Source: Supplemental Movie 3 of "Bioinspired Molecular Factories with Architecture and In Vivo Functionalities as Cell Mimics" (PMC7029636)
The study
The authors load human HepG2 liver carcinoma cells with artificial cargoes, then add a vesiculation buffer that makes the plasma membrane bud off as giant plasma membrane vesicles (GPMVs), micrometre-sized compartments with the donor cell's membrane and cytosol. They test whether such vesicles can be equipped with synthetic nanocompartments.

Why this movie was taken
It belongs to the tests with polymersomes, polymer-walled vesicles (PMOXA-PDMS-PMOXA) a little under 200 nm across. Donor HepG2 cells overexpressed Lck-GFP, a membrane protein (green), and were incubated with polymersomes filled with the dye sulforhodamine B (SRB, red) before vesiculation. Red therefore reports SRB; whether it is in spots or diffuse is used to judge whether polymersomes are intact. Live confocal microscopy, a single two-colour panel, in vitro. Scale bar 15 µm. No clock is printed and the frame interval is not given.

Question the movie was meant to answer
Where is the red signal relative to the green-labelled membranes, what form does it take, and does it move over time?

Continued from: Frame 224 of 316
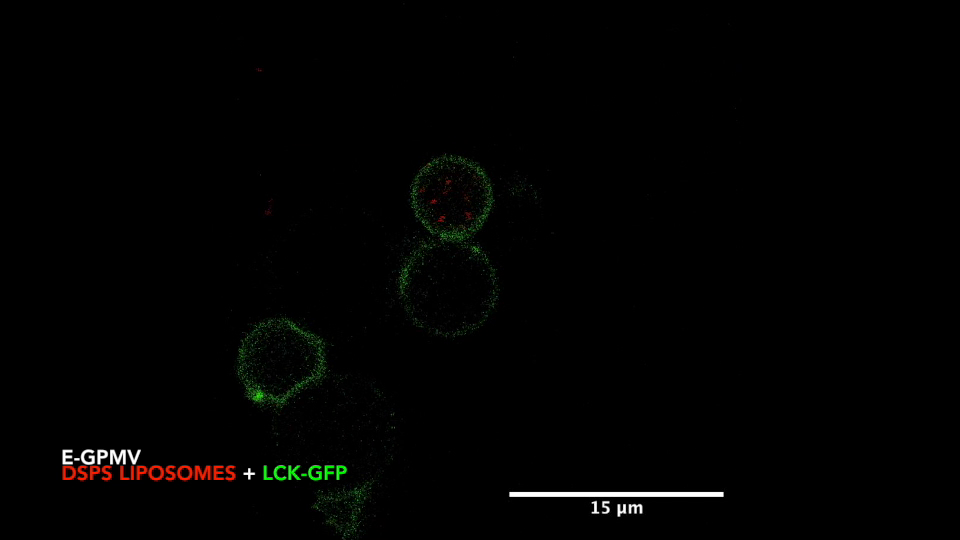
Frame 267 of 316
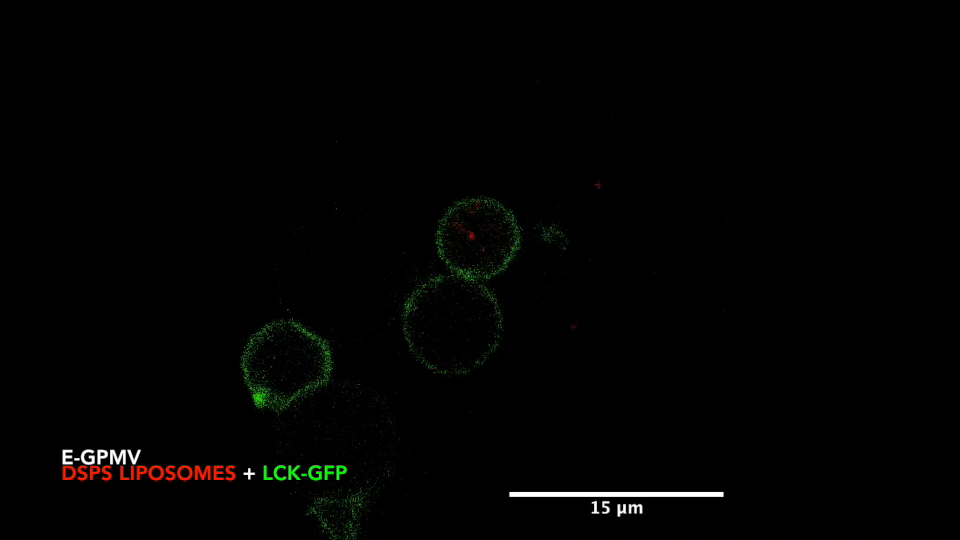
The loaded pair still behaves as an adherent doublet, now rolling past its surroundings. The SRB-carrying vesicle travels about 3.5 µm and its neighbour about 2.5 µm, moving toward the level of the separate vesicle as their axis turns roughly 15°. The separate vesicle shifts less than 0.5 µm, so shared stage drift cannot explain this; local flow or jostling probably does. The GFP-positive fragment beside the loaded vesicle swings round with the pair by a similar angle, so it probably belongs to another dim vesicle attached there, or rides the same flow. The neighbour's Lck-GFP patch turns the same way and still faces the large dim vesicle.

The junction holds during the turn, and the neighbour still has no clear SRB. Inside the loaded vesicle, carriers scatter, clump toward the junction, fade near the opposite pole, then form one bright mid-lumen spot with fainter ones, without lasting diffuse SRB. This still fits trapped, mobile, dye-retaining particles.

The separate vesicle keeps its flat upper flank and lower dent, as expected if both contacts hold while the pair rolls by; the bright Lck-GFP spot persists.

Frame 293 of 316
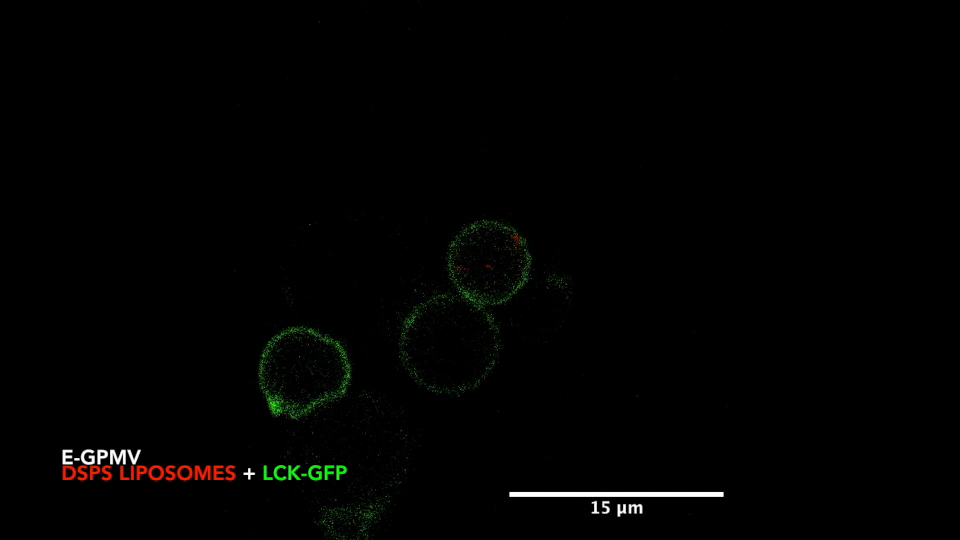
The loaded GPMV and its neighbour remain an adherent pair of separate compartments. Over the interval they move about 1.9 and 1.4 µm respectively, turning roughly another 10° with the junction intact, and the neighbour still shows no clear SRB. The separate vesicle and patch also shift by over 1 µm, so the patch is less firmly held than I suggested.

The GFP-positive fragment swings about 1.5 µm around the loaded vesicle's flank, roughly half of it accounted for by the pair's own turn, and a faint rounded outline continues from it. This supports a dim vesicle beside the pair, with the fragment as part of its membrane, loosely held rather than fixed.

SRB carriers split between opposite flanks, fade, return as many bright spots, then thin to a few, one at the rim. Bright free particles appear outside in the same scan as that return, so a detection or focus change may contribute. Diffuse SRB never accumulates, again favouring dye retention.

The separate vesicle keeps its flattened upper flank, lower dent and bright Lck-GFP spot through this shift.

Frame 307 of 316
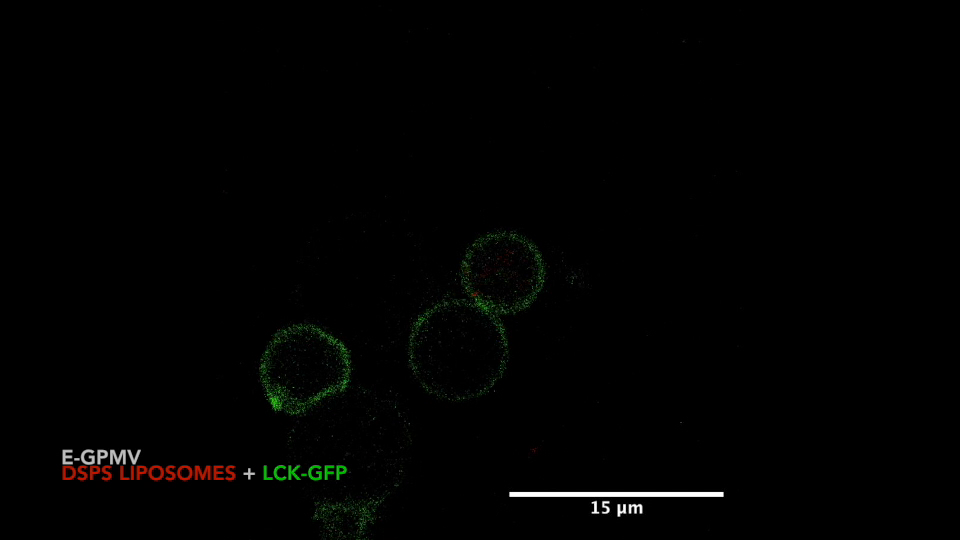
The SRB carriers remain mobile, largely dye-retaining particles confined to one GPMV. They leave the rim, form two bright spots on the outer side of the lumen, then give way to dim, scattered SRB with one spot just inside the Lck-GFP rim at the junction. Most have probably left focus, as in earlier dips that recovered. Some release cannot be excluded from this scan alone, but the lumen as a whole is no brighter in diffuse SRB, as released dye should make it.

The neighbour still shows no clear SRB, although a carrier lies at the contact: the pair adheres without visible transfer. The pair moves about 1.2 µm (loaded) and 0.7 µm (neighbour), turning about 4°, while the separate vesicle hardly moves. Its lower dent meets the faint vesicle's now clearer round outline, supporting contact-shaped bending. The fragment beside the pair dims, probably by leaving focus.

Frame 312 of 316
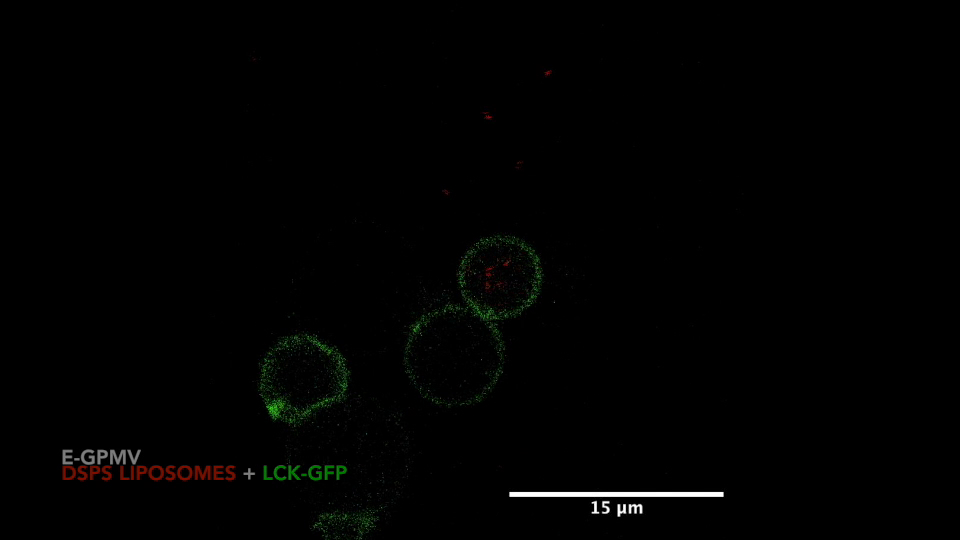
The loaded vesicle's carriers had not lost their dye. A new scan brings back several distinct SRB spots near mid-lumen, so the dim, scattered SRB of the previous scan was most likely particles out of focus, not release. About four free SRB particles also appear in the medium in this scan, so a change in focus or detection may contribute to the return.

The carrier at the junction has gone from view, and the adherent neighbour still has no clear SRB, again giving no sign of transfer. The Lck-GFP thickening is still visible on the neighbour's flank facing the large dim vesicle, after all the pair's turning, which fits a lasting contact or a fold in the neighbour's membrane.

All the vesicles and the patch shift about 0.4–0.7 µm the same way, suggesting shared drift. The separate vesicle keeps its lower dent, flat upper flank and bright Lck-GFP spot.

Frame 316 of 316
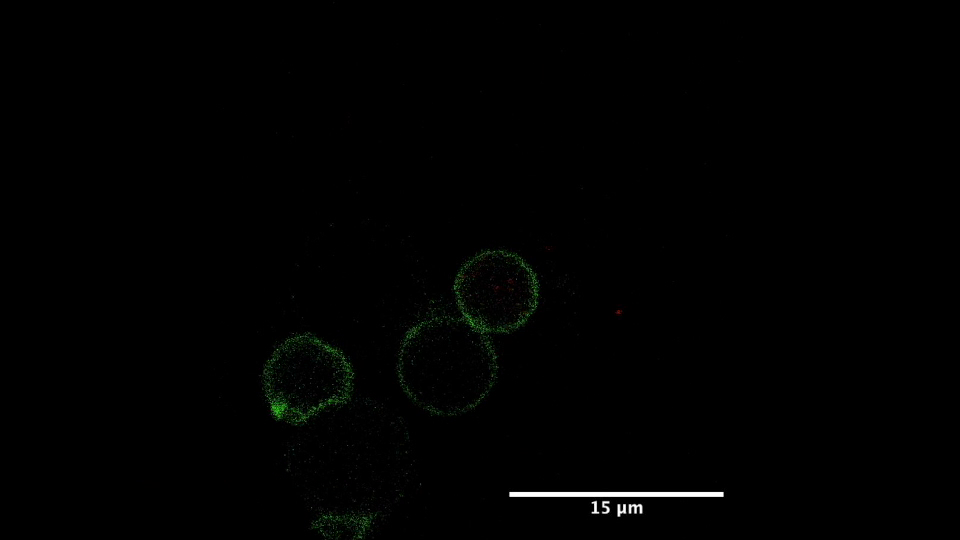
The loaded GPMV still holds mobile carriers in its lumen. In the one new scan, which is then held to the end, SRB thins from a mid-lumen group to a few dim spots, with fainter ones near the rim. They have most likely left focus, as in earlier dips that recovered, but no later scan can test this. SRB does not become diffuse across the lumen, and the neighbour still shows no clear SRB. The four free particles are gone and a bright one lies farther out on the loaded vesicle's side.

The pair moves about 1 µm still joined, while the separate vesicle shifts about 0.3 µm the other way sideways, so local flow or jostling fits better than shared drift. The neighbour's Lck-GFP thickening, and the separate vesicle's flat upper flank, dent and bright spot, all persist to the end, favouring lasting contacts with the dim vesicles over passing ones.

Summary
GPMVs bud from HepG2 cells as cortex-poor membrane bags, and can trap carriers the donor cell took up. Times are frame numbers, since no clock is printed; the movie holds 74 scans, a new one about every four frames. Of three clear Lck-GFP-rimmed vesicles, only one ever clearly held SRB, as discrete spots. From frame 6 the spots rearranged at every new scan, sometimes near the rim, often mid-lumen, probably by Brownian motion. They faded and returned repeatedly (frames 109–130, 305–310), as particles leaving focus would, and diffuse SRB never accumulated. Both labels dimmed gradually: SRB in the lumen by over a third between the first and last thirds of the movie, Lck-GFP in the three rims by about 20–40%, probably mostly by bleaching.

The loaded vesicle stayed joined to a neighbour without clear SRB while their axis swung slowly back and forth through more than 30°. The separate vesicle, round at first, was dented below and flattened above by about frame 49 and stayed so; each mark faced a large, dim vesicle. A bright Lck-GFP spot grew beside the dent over frames 53–66 and persisted. The three clear vesicles ended roughly 7–8 µm from their starting positions in a similar direction, so shared drift or flow dominated, with local jostling added.

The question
Largely answered. SRB lies mainly inside one Lck-GFP rim, as mobile spots (frames 1, 49, 164, 267), with a few free particles outside. Spots were not concentrated at the rim, although those overlapping Lck-GFP are harder to detect, and visits to mid-lumen argue against permanent membrane attachment. Spots without rising diffuse signal support largely intact, dye-retaining carriers. Faint SRB between the spots is real, since the neighbour's lumen lacks it, so some leaked dye or out-of-focus particles are present; its share of the lumen signal did not grow, though bleaching could hide a slow leak.

A single plane cannot fully separate diffusion from vesicle tumbling, or intact carriers from endosomes holding them, and no diffusion rate can be measured. The title says "DSPS liposomes", and the paper's other movies carry titles one step out of register with the numbered legends. The carriers are therefore most probably DSPS liposomes, and this movie should not be taken as evidence about polymersomes.

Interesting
1. *Lasting marks where vesicles meet (frames 49–316).* The dent and flat flank of the separate vesicle, and an Lck-GFP thickening on the neighbour's rim (clear from about frame 70), all keep facing dim vesicles as everything drifts and turns. Contact probably shapes them; the thickening could instead be a fixed membrane patch carried round by the pair, and the bright spot a fold, clustered domain or attached fragment. A second membrane dye, z-stacks and FRAP could separate these; a fold should brighten both markers.

2. *Adhesion without visible cargo transfer.* The pair stayed joined throughout, even when carriers reached the junction (frames 79, 307), and no SRB spot appeared in the neighbour in any scan. The membranes may adhere without fusing, or remain tethered after budding. Absence of small-molecule exchange is untested. Bleaching a soluble dye in one lumen would test continuity, and pulling with micropipettes would test adhesion.

3. *Uneven vesicles.* One clear vesicle was visibly loaded, and large neighbours had very dim Lck-GFP; a GFP-positive fragment beside the pair seems to sit on another dim vesicle. Donor-cell differences or chance capture could explain this; three vesicles cannot distinguish them, and dimness may partly be focus. Z-stacks or flow cytometry of many vesicles, compared with donor-cell uptake and expression, would.

